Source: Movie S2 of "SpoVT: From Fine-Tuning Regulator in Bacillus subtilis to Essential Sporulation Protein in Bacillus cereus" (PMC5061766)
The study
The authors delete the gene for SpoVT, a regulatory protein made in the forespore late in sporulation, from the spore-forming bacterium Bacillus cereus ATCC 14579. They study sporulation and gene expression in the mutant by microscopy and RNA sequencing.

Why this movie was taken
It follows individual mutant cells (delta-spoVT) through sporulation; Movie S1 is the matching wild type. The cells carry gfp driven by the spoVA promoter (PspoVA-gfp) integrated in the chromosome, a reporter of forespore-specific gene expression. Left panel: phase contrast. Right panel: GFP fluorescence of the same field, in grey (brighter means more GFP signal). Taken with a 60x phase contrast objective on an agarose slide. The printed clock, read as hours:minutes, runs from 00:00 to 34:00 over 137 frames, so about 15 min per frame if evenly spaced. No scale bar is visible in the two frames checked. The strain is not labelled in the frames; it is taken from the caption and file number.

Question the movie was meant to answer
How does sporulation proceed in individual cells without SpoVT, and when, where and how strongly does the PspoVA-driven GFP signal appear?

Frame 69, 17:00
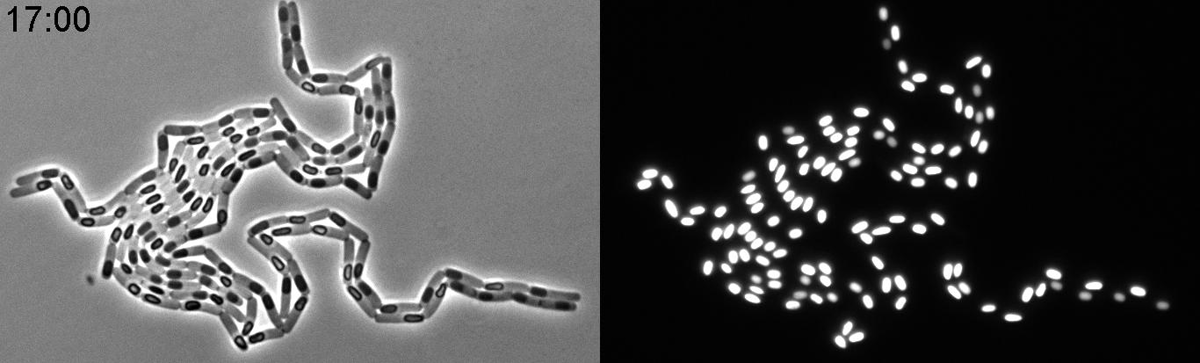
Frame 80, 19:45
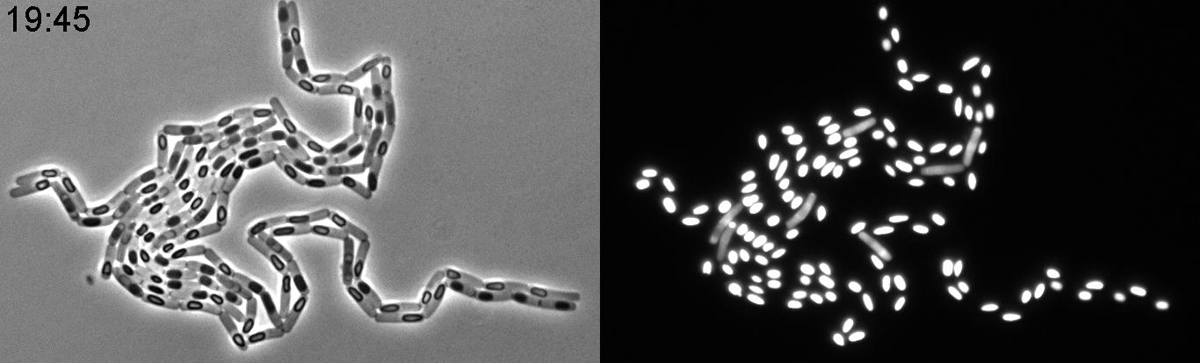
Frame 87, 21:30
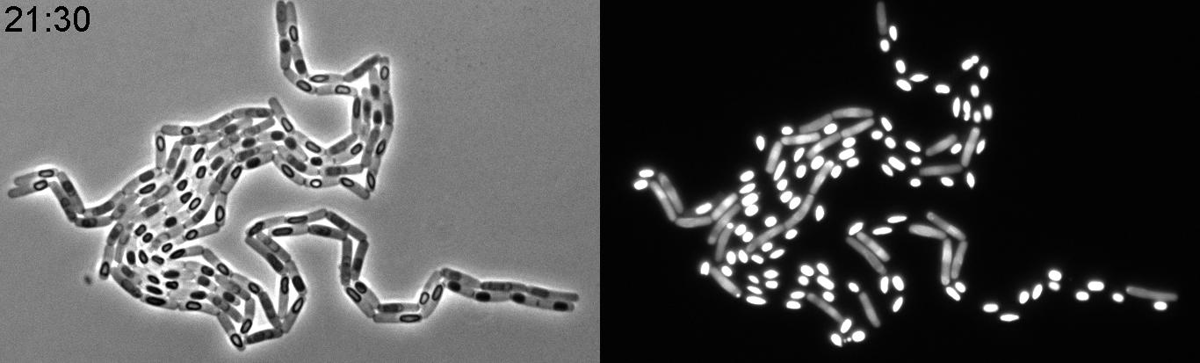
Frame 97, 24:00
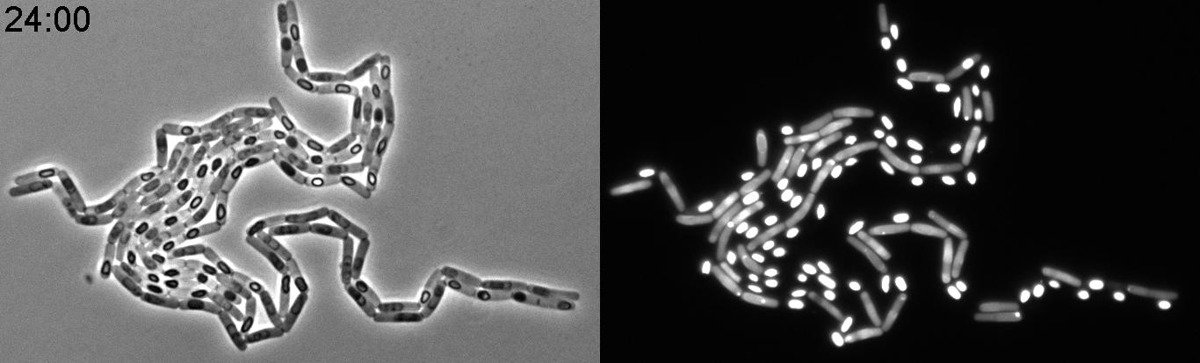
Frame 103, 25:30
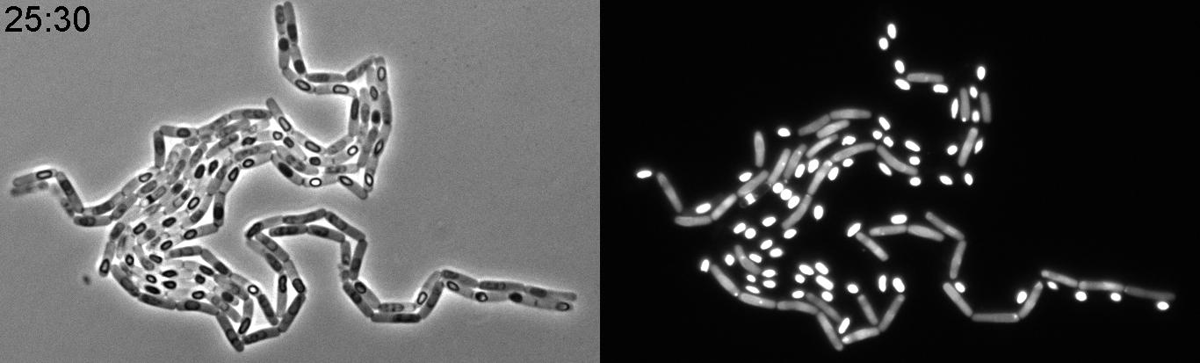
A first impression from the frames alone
Partly refractile forespores turn dark and swell inside sealed mother cells before GFP escapes, like germination at the wrong time and place. Frames: pale centres appear from 15:30. Many of these forespores then turn fully dark, often swell, and only later spill GFP (first at 18:00 to 18:30; still seen at 31:30 then 32:30, and 33:45 then 34:00). In the notes' count, about three quarters of the failures that had gained a pale centre darkened at least one frame before spilling. Established: loss of refractility and core swelling mark core rehydration, as in germination. Inference: the order argues against simple mechanical rupture as the first event. It suggests that germination proteins or cortex lysis act before the spore is finished, although a weak cortex or leaky inner membrane remains possible.

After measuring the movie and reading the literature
Half-made spores go dark before they burst
In one colony of Bacillus cereus lacking SpoVT, 41 of 47 half-finished spores that had begun to turn pale and later failed went dark first and lost their contents into the mother cell at least 15 minutes later, typically after about an hour; why they go dark was not tested.

First, the limit: nothing here tests the cause. There is no measurement of DPA or cortex, no germination-gene deletion and no second mutant movie.

As a spore matures its core dries and shines in phase contrast; germination reverses this (established knowledge). The question is whether failing forespores of the spoVT mutant go dark before their GFP escapes. They usually do. Of 76 forespores that lost their compact GFP signal, 47 had gained a pale centre, and 41 of those 47 darkened at least one 15-minute frame earlier, with a median lead of about an hour. The other 29 never passed the pale test, so the claim does not cover them. The result holds across thresholds (86-88%) and before the late focus drift (36 of 42). No pale survivor had darkened for good by frame 117 (0 of 35).

During the dark interval the core grey level roughly halves while GFP stays near saturation. The GFP outline is larger in 27 of 28 measurable cells. Where neighbours allow it, the mother cell stays nearly free of GFP until the spill, although 3 of 14 hand-picked cells show a small early rise. Some measurements go the other way. Three cells seem to darken and spill together, 6 of 25 darken gradually, and rounding is not general: 16 of 34 became rounder and 9 of 34 longer.

Artefact is unlikely. The two channels share stage jitter at zero lag. In the wild type, the same measurement sees 66 of 66 forespores brighten, and none darkens or loses GFP.

So mechanical rupture is not the first event in most pale failures. A germination-like process is my best explanation, at about even odds. A cortex too weak to hold the core dry predicts the same order and stays a strong rival, especially as some forespores seem to burst without a pale stage. Higher CwlJ1 and SleL RNA favours germination enzymes; lower gerIA RNA does not favour extra receptor.

The source paper describes prespore lysis and already proposes premature germination, from RNA data. Its Figure 3B even shows one dark, still-sealed forespore at T20, without comment. Premature germination is described for B. subtilis SpoVA mutants, and inappropriate SleB activation for low DPA. The nearest likely precedent, PMC5570633, could not be opened. What remains is a counted order and delay, in one colony: a modest addition to the authors' suggestion. Deleting receptors and cortex-lytic enzymes in the mutant and rescoring darkening would decide.

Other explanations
1) Cortex too weak to hold the core dry, no germination enzyme needed: about 35%. For: poor refractility of most mutant forespores, failure without a pale stage, some blebs. It predicts the same order, so the movie cannot separate it from the best explanation.
2) Leak of DPA or ions through a faulty inner membrane or SpoVA channel while GFP is retained: about 10%. For: small molecules could leave before a protein. Not tested.
3) Mechanical rupture as first event: about 3% for the pale majority (41 of 47 against); possible for k5, k6, k73 and undecided for the 29 never-pale failures.
4) Artefact of channel lag, focus or tracking: about 2%; lag 0, 36 of 42 before focus drift, and 0 of 66 in wild type argue against.
5) Phototoxicity as a contributor: not excluded; the wild type survives, but no unilluminated mutant time-lapse exists. Figure 2 shows that mutant cultures fail without time-lapse, so light is not the sole cause.

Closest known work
PMC5061766 (source, opened): same mutant and movie, proposes premature germination, one dark sealed forespore visible in Figure 3B; left as new is only the counted order, its duration and the swelling.
PMC13059800 (opened, search passages only): Bacillus anthracis and B. cereus SpoVA2; calls phase-dark spores a hallmark of failed DPA accumulation and inappropriate SleB activation; in B. subtilis strains carrying B. cereus SpoVA2, lack of gerA did not suppress the defect. Different genes, end-point images in the passages seen.
PMC11841064 (review, opened, passages only): loss of SpoVAA or SpoVAB gives premature germination, suppressed by deleting gerA.
PMC7769602 (opened, passages only): B. subtilis forespore shape; phase-dark spores without cortex, relevant to rival 1.
PMC12331253 (opened, passages only): B. cereus cortex lytic enzymes; CwlJ1 in the coat; no premature germination in those passages.
PMC5570633 (NOT opened, not in the open collection; title seen as a citation): GerA triggers premature germination in response to morphological defects during sporulation. Probably the nearest precedent; whether it shows single-cell order is unchecked.

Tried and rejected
Withdrawn on re-check: a general claim that darkened forespores round up (16 of 34 fall, 9 of 34 rise, p=0.08). The null aspect changes in survivors were 18 falls and 18 rises of 140, so shape does become unstable, but without a clear direction. Corrected: threshold range is 86-88%, and the wild-type test now starts at frame 53 rather than 90. A first wild-type registration gave a 5-pixel shift, but direct alignment gave 1 pixel and no shift was applied. Channel lag and drift rejected. Late darkening of survivors (9 by the metric, frames 118-135) was not counted because of focus drift, although k4 looks real. Total GFP could not be balanced because forespores saturate. Searches found no closer single-cell time-lapse.

